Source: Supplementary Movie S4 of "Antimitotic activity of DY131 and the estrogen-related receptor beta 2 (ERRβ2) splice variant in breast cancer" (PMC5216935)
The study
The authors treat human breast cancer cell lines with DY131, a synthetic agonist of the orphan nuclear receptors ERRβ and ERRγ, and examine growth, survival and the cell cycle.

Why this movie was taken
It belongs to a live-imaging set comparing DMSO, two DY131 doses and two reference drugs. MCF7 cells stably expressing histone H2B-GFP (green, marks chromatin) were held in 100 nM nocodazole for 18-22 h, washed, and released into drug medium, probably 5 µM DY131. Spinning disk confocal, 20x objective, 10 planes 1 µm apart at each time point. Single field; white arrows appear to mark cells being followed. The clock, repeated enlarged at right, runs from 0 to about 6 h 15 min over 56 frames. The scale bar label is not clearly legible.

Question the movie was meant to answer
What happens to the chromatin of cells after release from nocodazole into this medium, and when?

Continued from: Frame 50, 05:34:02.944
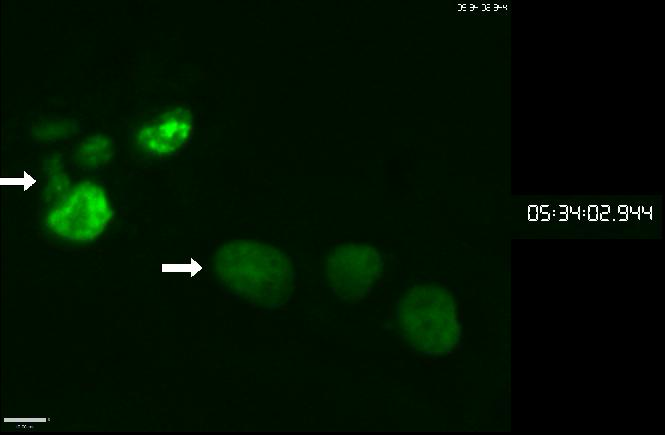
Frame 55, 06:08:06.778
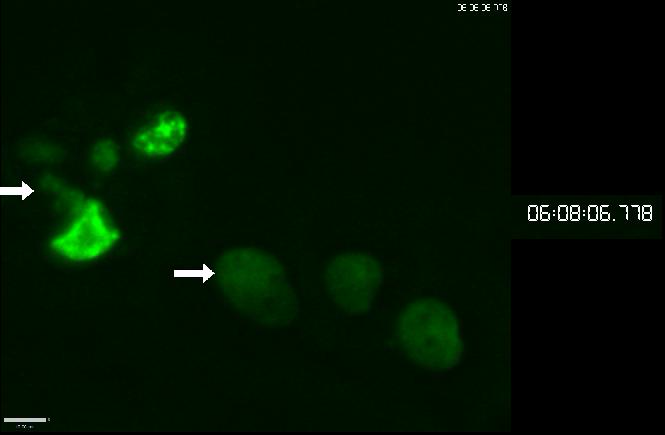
The upper arrowed cell's three-way division now settles into abnormal interphase nuclei. All three products stay smooth, separate and increasingly dim, with no sign of rejoining or recondensing. The arrowed product remains uneven, its two lobes alternately more distinct and then drawn into an irregular strand. Probably its chromosomes were too scattered at exit to cluster under one envelope, giving a lobed nucleus or micronuclei. Dimming fits decompaction and flattening, though focus may add to it.

The curved nucleus switches repeatedly between rounded and sharply triangular outlines, which favours fluctuating cytoskeletal or neighbour forces. It also brightens by about a fifth at an unchanged outline while the distant nucleus does not, so it may be compacting or rising into better focus. The slipped cell's nucleus also changes shape while keeping bright foci, without fragmenting or steadily shrinking, so chromatin stress remains possible but the case for early death gains nothing. The lower daughters stay in interphase.

Thus, by six hours, the three initially arrested cells show probable slippage, delayed bipolar segregation and probable multipolar segregation. The arrowed cells of the likely DMSO movie each divide in two, which makes a drug contribution plausible, but neither began from this scattered arrest.

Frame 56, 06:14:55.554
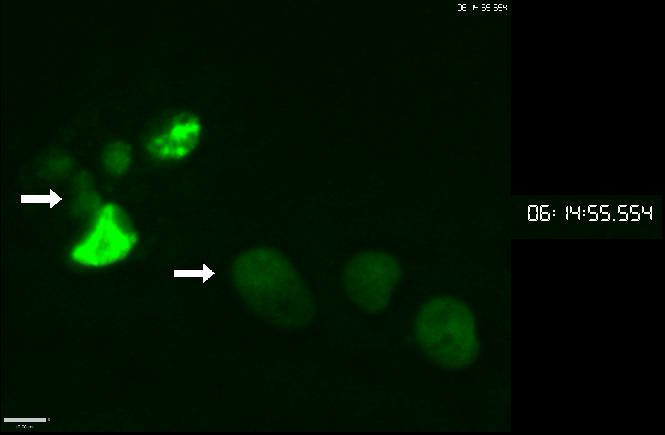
The upper arrowed cell ends the recording in interphase with its genome still split three ways: all three products stay smooth and separate, and none recondenses or fuses. The arrowed product, an irregular strand seven minutes ago, now shows two softly rounded lobes that still touch. That fits my suggestion of a lobed nucleus, or two small nuclei side by side, though its shape has fluctuated before.

In the slipped cell's nucleus, part of the chromatin now looks gathered into a larger, brighter patch among the foci. Chromatin compaction under stress could do this, but so could tilt or focus, and the nucleus has not fragmented, so death remains unproven. The curved nucleus keeps its triangular outline and about the same projected area while the whole of it brightens further, continuing the rise of the last half hour. Compaction, or lateral squeezing that lifts more of it into the imaged depth, could do this. The whole field shifts together, so that movement is not migration.

The lower cell's daughters remain in interphase, essentially unchanged, so its delayed bipolar division still looks stable.

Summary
Nocodazole holds cells in prometaphase because, without microtubules, unattached kinetochores keep the spindle checkpoint on and Cdk1-cyclin B active. After washout, a cell must rebuild a bipolar spindle or leave mitosis without one. H2B-GFP shows three outcomes here, while the spindles are inferred.

Three cells start with condensed, unaligned chromosomes. The uppermost contracts its chromosomes from about 27 minutes, smooths by 55 and has one indented nucleus by 1 h 08, holding most of the original H2B signal, which is probably mitotic slippage. The lower arrowed cell gathers its chromosomes from about 2 h 30, forms a thick plate by 2 h 57, separates two masses by 3 h 04 and has interphase nuclei by 3 h 25. The upper arrowed cell forms a partial plate from 2 h 30, which bends into a V by 4 h 05. Its chromosomes then divide into three groups at 4 h 53 to 5 h and decondense by 5 h 14, and the nuclei stay separate to the end.

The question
The movie answers partly. Clear: chromatin stays condensed for very different times, and all three cells eventually decondense it, as frames at 1 h 08 (single nucleus), 2 h 57 to 3 h 04 (two-way segregation) and 4 h 53 to 5 h 14 (three-way segregation and decondensation) show. Probable: slippage in the first and a multipolar spindle in the third, since microtubules, poles and cyclin B are unseen.

The companion movies make a drug effect plausible. In the likely DMSO movie, one arrowed cell starts with a rough plate and separates by 48 minutes; another enters mitosis near 1 h 56 and separates by 2 h 57. In the likely 10 µM DY131 movie, both arrowed cells stay condensed to 4 h 39, and a cell that condenses only after washout is still condensed about three hours later, so the nocodazole mitotic arrest alone does not explain its delay. Not answered: how much of this movie's delay and errors the drug causes. Cells are few, starts are unmatched, and treatments rest on file order, with the two reference-drug files identical.

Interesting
First, the upper arrowed cell approaches a bipolar plate, then bends it into a V before three groups with roughly 20, 40 and 40% of the H2B signal. In HeLa cells, chromosomes scatter from a held plate before extra poles appear, and release from a long monastrol arrest also gave three- or four-way segregation (PMC3149067), so this outcome need not be specific to DY131. I am moderately sure of multipolarity, less of the route. Imaging labelled centrioles and tubulin with H2B would distinguish these.

Second, the lower cell's daughters stay unequal to the end, with summed H2B ratios mostly 1.6 to 2.3, against 1.1 to 1.3 for a DMSO division. The polar chromosomes seen before anaphase may have gone unsplit to one daughter. Confidence is low, because the daughters together hold less signal than the parent, so part may lie outside the imaged depth. Deeper stacks or chromosome-specific FISH would test it.

Third, the slipped nucleus swells to a plateau at about 1 h 36, then loses over 40% of its projected area between 2 h 57 and 3 h 45 with little loss of H2B, and keeps coarse, bright foci. It could mean stress, DNA damage or early death, although cell rounding or tilt could contribute; confidence is low to moderate. Longer imaging with γH2AX, p53 and annexin V would help; MCF7 cells do not express caspase-3 (PMC2376174), so that marker would mislead.

